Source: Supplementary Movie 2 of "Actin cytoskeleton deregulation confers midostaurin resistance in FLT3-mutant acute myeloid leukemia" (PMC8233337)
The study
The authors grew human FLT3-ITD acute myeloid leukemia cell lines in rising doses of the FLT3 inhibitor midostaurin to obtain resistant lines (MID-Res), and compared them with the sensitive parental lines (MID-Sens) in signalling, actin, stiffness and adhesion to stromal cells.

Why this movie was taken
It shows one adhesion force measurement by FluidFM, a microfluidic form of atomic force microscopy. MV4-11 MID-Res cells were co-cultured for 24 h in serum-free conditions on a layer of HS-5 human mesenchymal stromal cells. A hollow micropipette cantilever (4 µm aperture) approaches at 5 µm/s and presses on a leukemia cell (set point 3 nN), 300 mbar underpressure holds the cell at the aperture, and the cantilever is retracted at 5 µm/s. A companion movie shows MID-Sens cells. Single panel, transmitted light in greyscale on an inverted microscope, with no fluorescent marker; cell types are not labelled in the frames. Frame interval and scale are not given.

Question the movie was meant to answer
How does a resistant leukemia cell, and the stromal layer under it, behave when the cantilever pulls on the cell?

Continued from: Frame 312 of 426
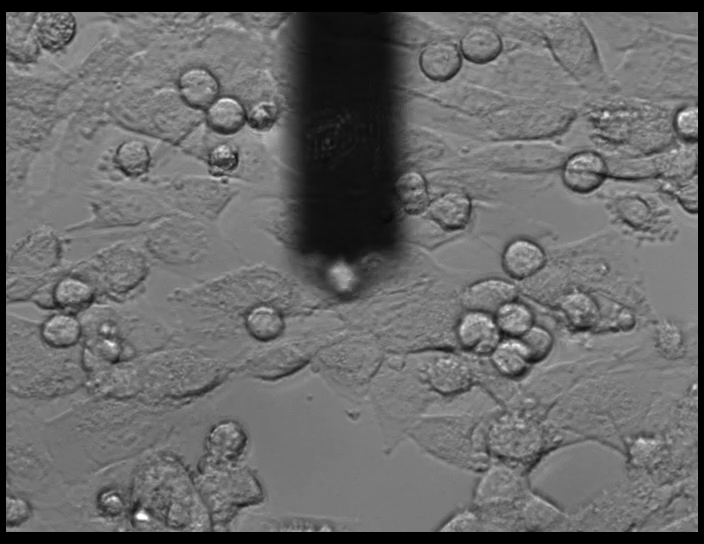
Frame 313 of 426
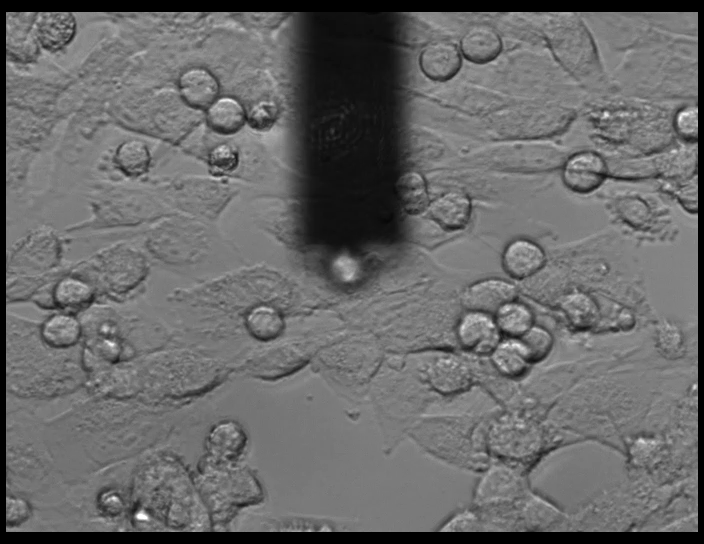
The target, probably an MV4-11 blast, stays with the cantilever as it moves a further fifth or so of a blast diameter away from the bare gap. Its bright centre travels with the tip and becomes slightly rounder, with a dark surround. That fits a compact blast held above the focal plane and acting as a lens, much as seated blasts gained bright centres when defocused. The cantilever is now back where it hovered at the start, when its end carried no such body, so the hollow tip alone cannot account for it.

The HS-5 cells show no delayed response. The small neighbour stays seated, and the strip just uncovered shows a continuous thin stromal edge with no hole, recoil or strand stretching after the blast. Any tether still joining the two would probably have to be very fine or hidden in the shadow. This supports completed separation at the blast-stroma contact, but the bonds' breaking force and the moment of rupture cannot be read from this sideways travel.

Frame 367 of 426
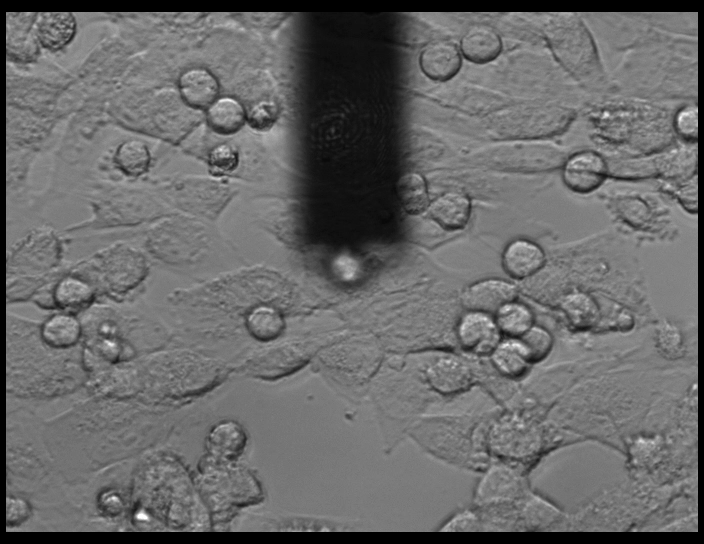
The separated state is stable: the target, probably an MV4-11 blast, stays with the now stationary cantilever, and nothing in the co-culture responds further. Its bright body keeps the same size, shape and place at the tip. Suction and the resistance of its cortex are therefore probably in balance, with no visible progressive aspiration through the aperture, although blur would hide slow or small changes.

The HS-5 cells at the vacated site also hold still. The spindle-shaped cell keeps its tip, the thin edges and bare-gap margin neither retract nor creep back, and the small neighbour stays seated. A torn stromal cell would probably round up or pull back given enough time, so this modestly strengthens the view that separation occurred at the blast-stroma contact and spared the stroma's matrix anchorage. Any elastic recoil was probably already over, but without a known frame interval, slower recovery or contraction cannot be excluded.

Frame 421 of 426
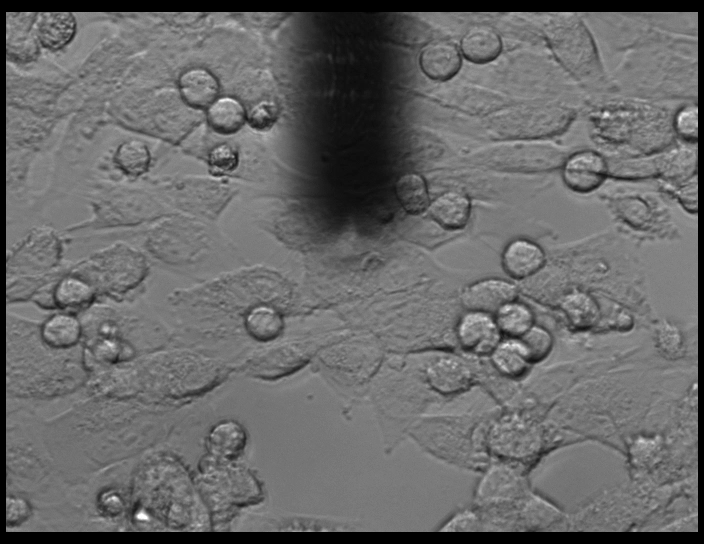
The target, probably an MV4-11 blast, is most likely being carried further above the layer, with no sign of a remaining link to the stroma. It stays steady until about frame 392, then its bright body spreads, dims and almost vanishes as the cantilever's edges blur, while the seated cells remain sharp. This fits the cantilever rising out of focus with the cell still held by suction, and no round blast drops back onto the uncovered layer.

The HS-5 cells do not rise, stretch or recoil during this withdrawal, and the small neighbour stays seated. Any tether strong enough to pull the stroma visibly has therefore probably gone, further supporting separation at the blast-stroma contact. A small curved body near the tip's last position becomes clear as the shadow thins. It lay in the same place before the cantilever touched any cell, so it probably belongs to the stroma, such as a fold or vesicle, and is neither a remnant of the blast nor evidence of tearing.

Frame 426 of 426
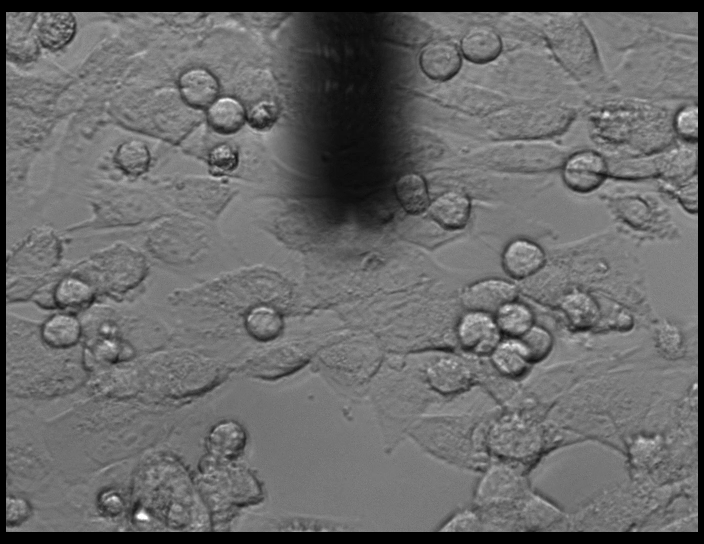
The co-culture does not visibly change over these last frames. The uncovered HS-5 cells neither recoil nor tear, the seated blasts keep their places, and no round cell drops back from the tip. The probable MV4-11 target can no longer be resolved in the cantilever's blurred shadow, so continued capture by suction is an inference. The small curved body near the vacated site also stays put, which fits something resting on or belonging to the stroma rather than a tether still under load.

The system therefore ends with a stromal layer that looks intact, its matrix anchorage having outlasted the blast-stroma contact. The bonds probably failed by receptor unbinding or by rupture of fine membrane tethers. However, retraction was mainly vertical and obscured by focus changes, so stretching and elastic recovery of the HS-5 cells during the pull could have been missed. Bond strength must come from the cantilever's force curve, and any effect of resistance from comparison with MID-Sens cells.

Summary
Compact round cells, probably MV4-11 MID-Res blasts, sit on spread HS-5 stroma. In other work, VLA-4, CD44 and CXCR4 support such attachment [PMC3259714], so a pull loads the receptors, both cells' cortices and the stroma's matrix anchorage in series.

Until about frame 49 the co-culture is at rest. Around frames 52-60 the cantilever moves over a blast about a third wider than its neighbour. Slow changes up to about frame 200 mostly follow focus, and first contact is not resolved. Between about frames 212 and 240 the target narrows while its neighbour does not. At comparable focus it is then a fifth narrower than before, most likely because suction has drawn it toward the aperture. From about frame 252 to 293 the seated cells fade steadily while the target and tip stay sharp, which is probably the retraction. At frame 308 focus drops back to the stroma and the target appears above it. Through frame 313 it travels sideways with the tip, leaving its site empty. The stroma looks intact through frame 426. From about frame 392 the tip and blast rise out of focus.

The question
The movie answers this largely. The resistant blast narrows under suction, shows no further visible stretching, comes off the stroma and travels with the cantilever; the tip carried no such body before. The HS-5 cells return to their places, without visible tearing, lasting strain or dragged strands, and the neighbour stays seated, ending only about a twentieth of its width away. Separation therefore probably occurred at the blast-stroma contact.

Rupture probably fell during the slow separation, but it is seen from below with the stroma out of focus, so transient stromal lifting, stretching along the line of sight and tethers could have been missed. In the companion movie a MID-Sens cell also detaches and leaves intact stroma, so detachment alone does not show how strong the adhesion was. That needs the force curves.

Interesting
1. A distant blast overlaps a thin process, visible within its outline (clear at frame 249). Blasts may bind narrow stromal extensions as well as broad sheets. Overlap is fairly certain; whether the blast lies over or under the process, and bonding, are not. Confocal imaging of membrane-labelled cells with VLA-4 and VCAM-1 staining, plus force measurements sorted by site, would test this.

2. Several blasts form a tight cluster against a probable HS-5 body and keep their contacts throughout. Blast-blast adhesion could add to stromal anchorage, or the cells could be recent daughters. Persistence is clear, the cause is a guess. Lineage imaging, and pulling clustered versus single blasts with integrins blocked, would separate these.

3. Some granular cells have ragged edges before the approach and still do at the end. Serum-free stress, apoptosis or retraction could explain them, and their identity is uncertain. Dying stroma might weaken local anchorage and so affect measured forces. Annexin V and a stromal marker, with and without serum, would test this.

